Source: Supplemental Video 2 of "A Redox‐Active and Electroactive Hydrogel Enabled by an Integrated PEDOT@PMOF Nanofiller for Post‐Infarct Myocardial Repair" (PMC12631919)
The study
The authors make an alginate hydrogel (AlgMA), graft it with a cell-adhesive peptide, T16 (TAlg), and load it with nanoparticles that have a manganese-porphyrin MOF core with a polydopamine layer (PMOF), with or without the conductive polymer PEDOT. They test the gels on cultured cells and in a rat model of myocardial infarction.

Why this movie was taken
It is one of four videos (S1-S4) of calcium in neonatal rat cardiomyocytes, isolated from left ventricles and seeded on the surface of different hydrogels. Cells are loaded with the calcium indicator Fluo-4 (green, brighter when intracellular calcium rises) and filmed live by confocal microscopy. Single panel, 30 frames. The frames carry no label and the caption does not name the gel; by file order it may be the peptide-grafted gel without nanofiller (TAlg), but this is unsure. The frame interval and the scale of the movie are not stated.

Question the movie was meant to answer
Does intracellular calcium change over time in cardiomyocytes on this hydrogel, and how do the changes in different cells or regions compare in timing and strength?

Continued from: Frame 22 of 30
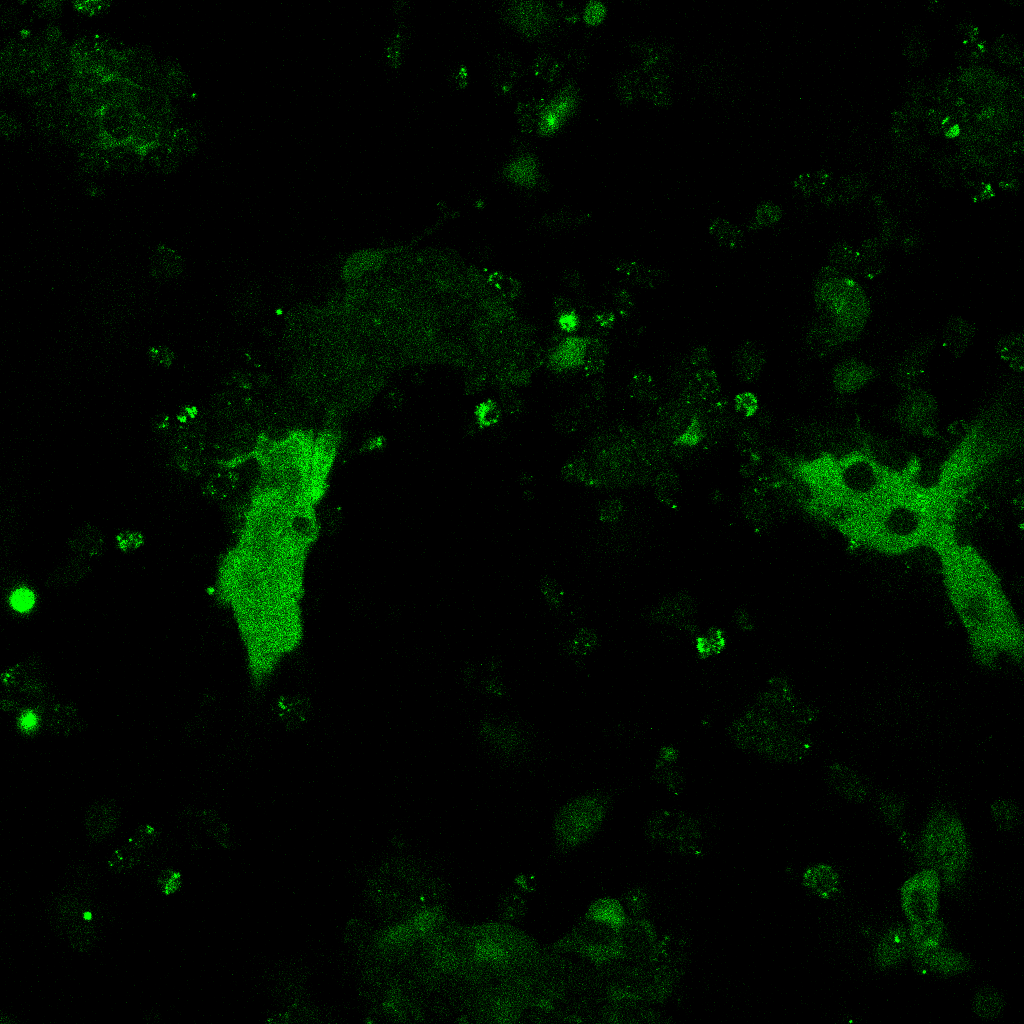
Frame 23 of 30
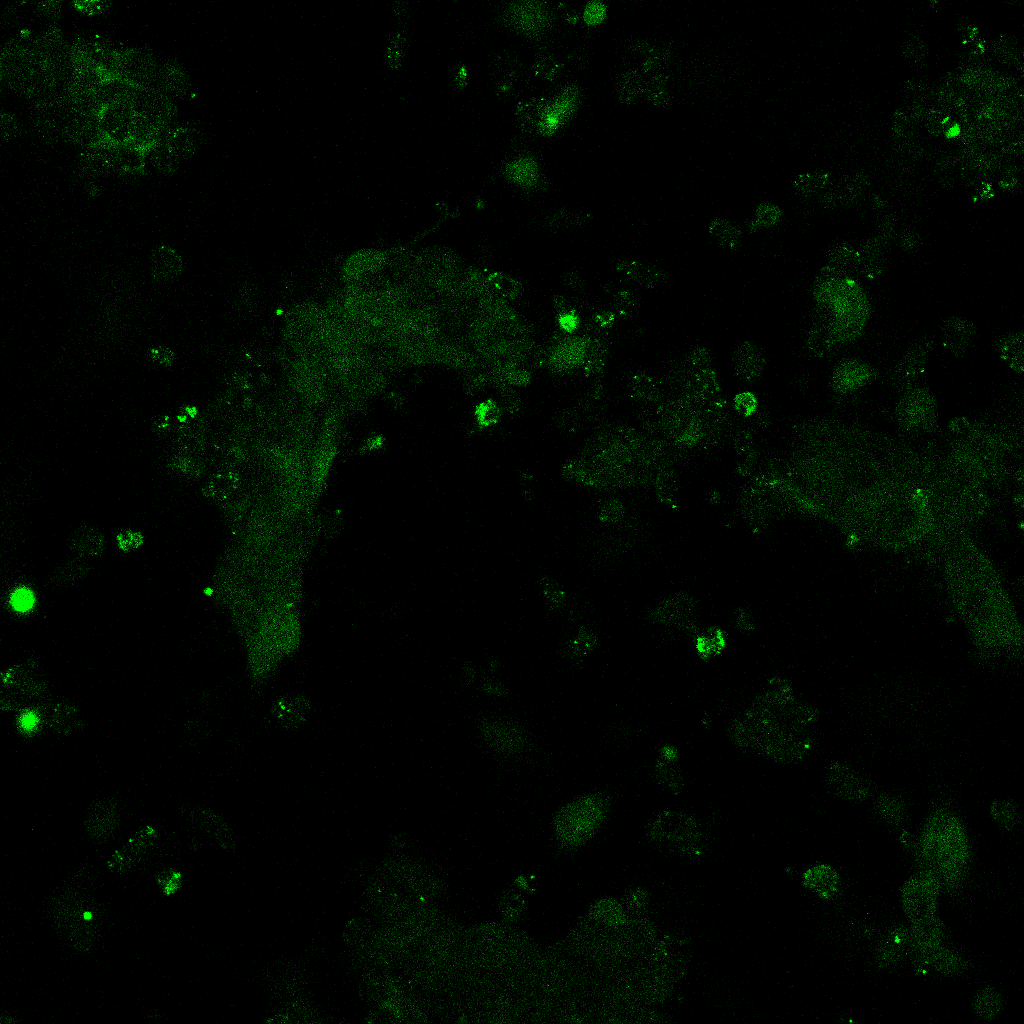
The culture is clearing calcium from the beat it just fired. Fluo-4 falls steeply in the arch's lower limb and the branched patch, and also in the bottom patch and the small cluster's ringed cells. The upper arch instead rises to a moderate glow with no sharp border, again fitting cells scanned just before the beat and now caught in its decline. A patch beyond the arch's upper side brightens slightly too, so it may share this beat.

At the same level, the branched patch and the body of the arch have both fallen to within about a third of their resting signal, so the two groups clear calcium at similar speeds. The arch's tip still lags its neighbours. The branched patch's dark centres fill in as its cytosol dims, as lagging nuclei should.

The small cell between the two groups loses its brightness with them. That makes a real, synchronous transient likelier, though it does not prove a bridge. The oval crest cell brightens little while the cells beneath it do, again suggesting poor coupling. The angular cell stays moderate, so its slow transient has not restarted.

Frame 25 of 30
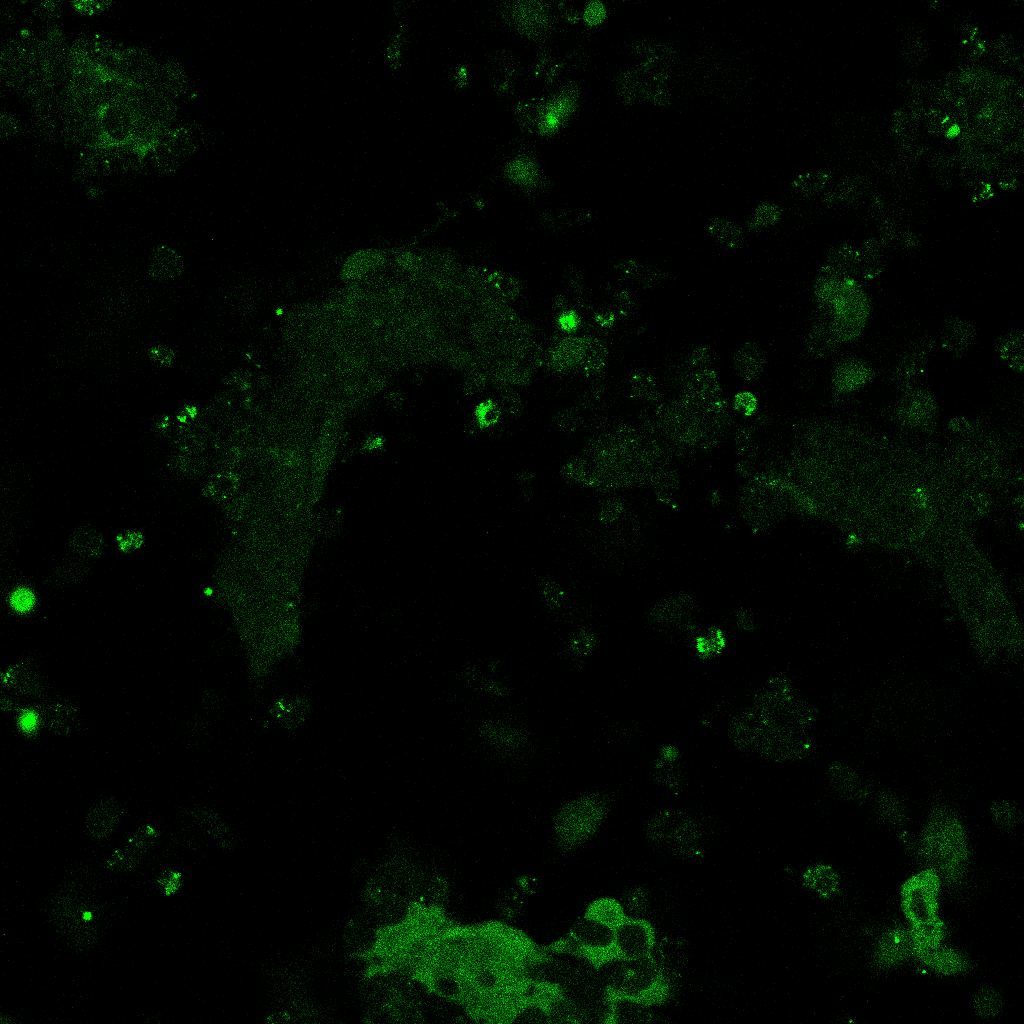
The bottom patch and small cluster fire again about three frames after the last shared beat, while the arch and branched patch remain in diastole. The arch first clears its remaining calcium, with its tip nearly matching its neighbours; Fluo-4 then jumps low in the culture, to about five times rest in the bottom patch. This is the third time the lower groups have lit first. A lower pacemaker remains possible, but one beat starting late in the downward scan would look the same. If so, the arch should next show a moderate glow without a border.

The bottom patch does not respond uniformly. Its upper lobe rises by less than half, although the cells just below it are scanned at the height of their release, and some areas deeper in the patch stay dim beside bright cells. Weak release or poor coupling probably explains these differences; stray light from bright neighbours may even account for part of the lobe's small rise. The larger dark areas may be weakly responding cells, while the smaller ones still fit lagging nuclei. The elongated cell beside the cluster again fails to fire, supporting poor coupling, and the angular cell stays moderate.

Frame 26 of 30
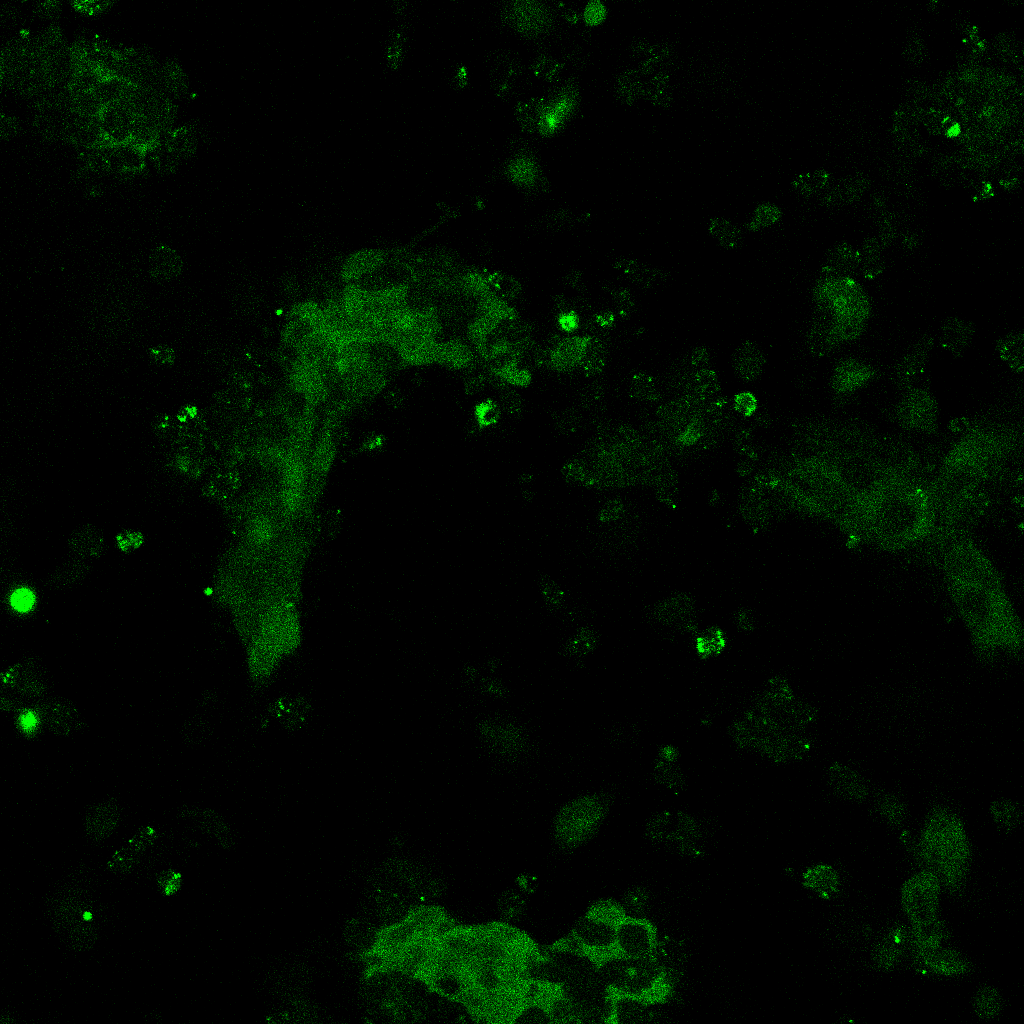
The arch has fired along its whole length since the lower groups lit up, and its moderate Fluo-4 glow has no level border, just as the late-scan reading predicted. The branched patch rises more weakly, completing a third round with this order. One shared beat caught partway through a scan is therefore favoured, although a lower pacemaker with delayed spread could still produce the same sequence.

The upper arch does not respond evenly: bright cytosol surrounds dark areas, some large enough to be weakly responding cells rather than nuclei. The tip again outshines the cells above it, supporting slower clearance.

The bottom patch has fired again, as in the fourth round. Its upper edge has dimmed and the signal strengthens downward through the patch, so the scan met the new release at its onset. The small cluster's ringed cells are still fading from the previous beat, but its lowest cell is lit; the cluster thus follows the patch by less than a tenth of a frame. The upper lobe lies just above the onset, so its dimness here says nothing about its coupling. The angular cell stays moderate, outside this beat.

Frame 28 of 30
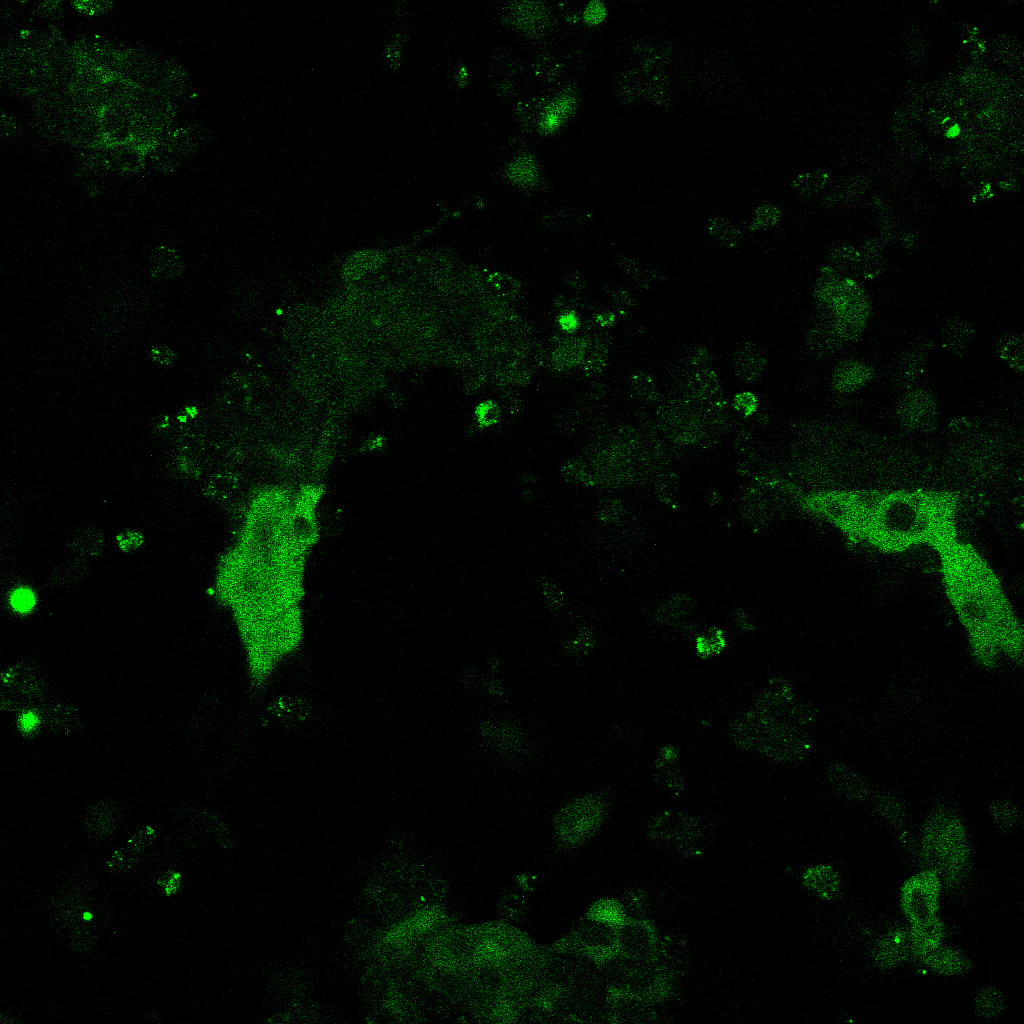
The culture fired twice in quick succession, cleared, and is now firing again about one and a half frames after the second beat. The bottom patch emptied one frame after its bright glow, while the arch and branched patch held theirs with dark centres still sharp, so both upper groups had just been released by the beat that caught the bottom patch at its onset. The first, second and fourth rounds also held two beats about a frame apart, so paired beats recur.

In the newest beat, Fluo-4 jumps in the arch's lower limb and the branched patch at almost the same level, again fitting a mid-scan onset. The arch starts marginally first this time, so a consistent lead by the branched patch now looks doubtful; near-synchrony still suggests coupling or a shared trigger. The abrupt border implies rapid calcium release, probably through ryanodine receptors. The bottom patch rises only moderately, probably because it was scanned later, during clearance. Its upper lobe barely brightens, and the elongated cell and the angular cell do not join in.

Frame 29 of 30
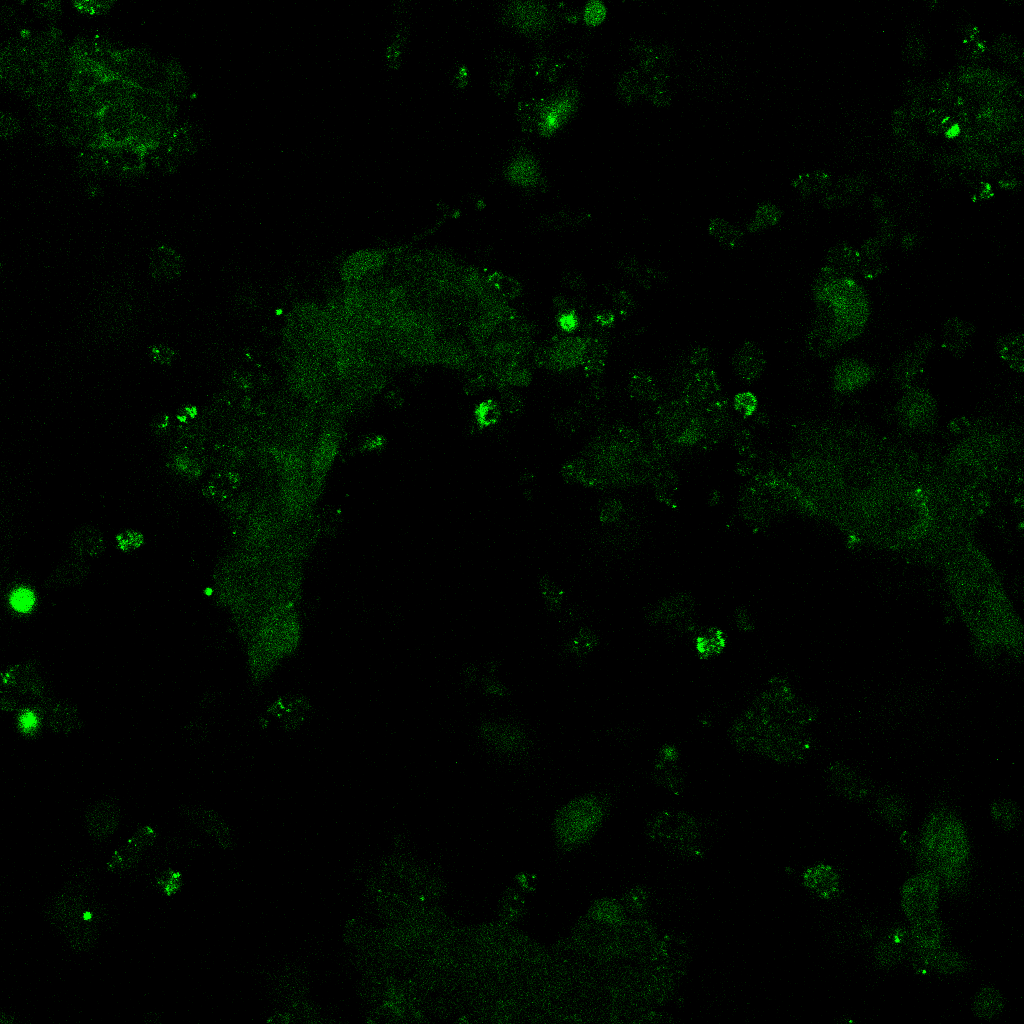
The culture is clearing calcium from its newest beat, and no group shows a fresh onset. Fluo-4 falls steeply in the arch's lower limb and branched patch, while the upper arch rises to a moderate, borderless glow. The two earlier mid-scan beats ended the same way, as expected if the upper cells fired just after being scanned and are now relaxing. The top patch beyond the arch also brightens slightly again, so it probably shares this beat.

The branched patch and the body of the arch recover at similar rates, but the arch's tip still lags, suggesting a lasting difference in that cell's SERCA or sodium-calcium exchange activity.

The bottom patch falls almost to the level of its upper lobe, which had barely brightened. Their comparable resting signal makes poor dye loading an unlikely reason for the lobe's weak response and favours weak release, poor coupling or cells of another type. The small cluster's dark centres blend in as its cytosol dims, fitting lagging nuclei. The angular cell stays moderate, outside this beat.

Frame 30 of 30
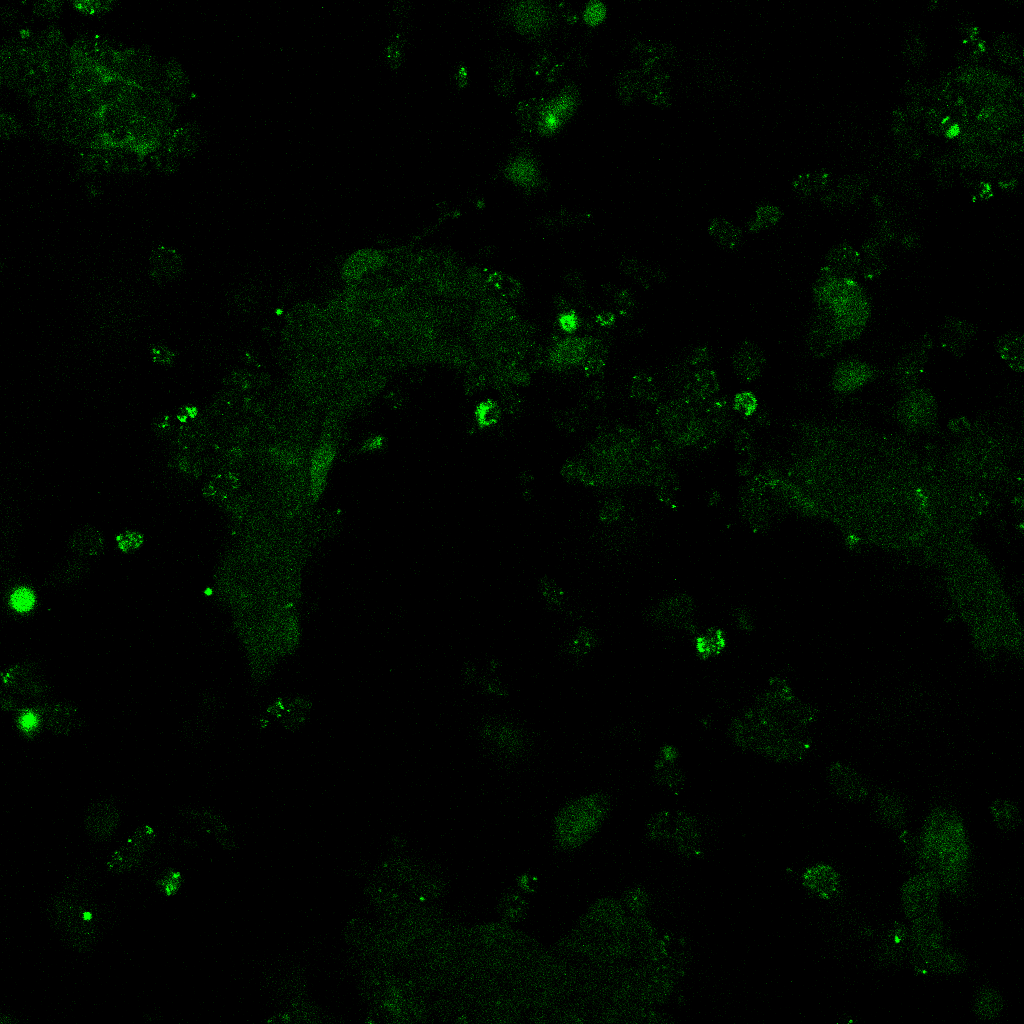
The arch is completing calcium clearance from the last beat, and the movie ends with the main groups in diastole. Its upper part and lower limb lose Fluo-4 signal together, as expected if both carried the same transient and SERCA and sodium-calcium exchange are now emptying the cytosol. The tip and the small cell on the bottom patch again fade almost to their neighbours' level, so they differ mainly in clearance speed, not resting calcium. The branched and bottom patches, already low, barely change.

Part of the arch's inner strip brightens while the cells beside it dim. Similar glows preceded some earlier beats, but the movie ends too soon to show whether one follows, so a trigger role remains a guess. The angular cell stays moderate, with no third slow transient.

Overall, calcium cycles repeatedly on this gel. The large patches fire together in shared, irregular beats, several of them in pairs, while most isolated round cells stay silent. A shared beat recorded line by line accounts for nearly all the apparent differences in order and brightness between patches; the trigger and the coupling route remain unresolved.

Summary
Cardiomyocytes on this gel cycle calcium repeatedly, and their separate patches beat as one. In such cells, an action potential opens L-type channels, ryanodine receptors release stored calcium, and SERCA and sodium-calcium exchange clear it. Fluo-4 shows the resulting rise and fall, not the channels themselves.

The frame interval is unstated, so times are in frames. About 11 beats occur: in frames 2, 3, 7, 8, 12, 16, 17, 22, 25, 26 and 28, with clearance ending the movie in frame 30. The level borders that shift between beats show that beats are caught partway through a downward scan. With that allowed for, one shared series of beats, and a decay time of about a third of a frame, reproduces the brightness of both the arch and the bottom patch. The bottom patch's apparent lead and the arch's apparent lag are therefore best read as scan phase.

One angular cell beside the arch produces only two slow transients, rising near frames 4 and 17. Most bright round cells never join in, and may be stressed, dying or holding trapped dye.

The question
The movie answers this partly. Intracellular calcium clearly changes: compare rest in frames 1, 15 and 30 with activity in frames 2, 3, 8, 12, 22 and 28. The main patches share every beat to within about a tenth of a frame. The branched patch leads the arch by just under that in frames 2 and 12 but not in 3 or 28, and the small cluster trails the bottom patch in frames 17 and 26. Strength is similar where cells are caught soon after onset, about five times rest in the arch, branched and bottom patches; fainter views are mostly later in the decay. Real differences remain between cells: the arch's tip and a small cell on the bottom patch clear about half as fast as their neighbours, and some cells stay silent. Shared timing does not show how separate patches are linked. Dim cells between them could carry the signal, since fibroblasts can electrically join cardiomyocyte networks (PMC3123623); movement of the gel could also, since cardiac spheroids without direct contact can synchronise mechanically (PMC8313529). One unlabelled gel without a control says nothing about the peptide or nanofiller.

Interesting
1. The angular cell's two transients each last about five frames and outlast the arch's beats. Each begins in an interval that contains a culture beat, but beats are common enough for this to be chance. It could be a poorly coupled myocyte with slow store release, or a non-myocyte such as a fibroblast. I am confident of the slow time course, not the cause. Ryanodine- or IP3-receptor blockers, followed by troponin and vimentin staining, would help.

2. Beats often come in pairs about one frame apart (2–3, 7–8, 16–17 and 25–26), between pauses of about 3.5–4.5 frames; frames 12 and 22 hold single beats, and 28 follows a pair after about 1.6 frames. Second beats are about as strong as first ones, so releasable calcium recovers within about a frame. Triggered activity after calcium overload, or an irregular pacemaker, could cause the pairing. I am fairly confident of the pairs, because each beat leaves a glow lasting most of a frame, but not of the cause. Fast imaging with a voltage dye, then blocking sodium-calcium exchange or ryanodine leak, would test it.

3. The bottom patch's upper lobe rises only by about half while its neighbours rise about fourfold or more (frames 7, 8, 16 and 25), despite a comparable resting signal. It may be weakly coupled, poorly excitable or made of non-myocytes, and stray light from bright neighbours may add to its small rise. I am fairly sure the response is weak, but unsure why. Connexin-43 and troponin staining, dye-transfer tests and direct electrical pacing would separate these.

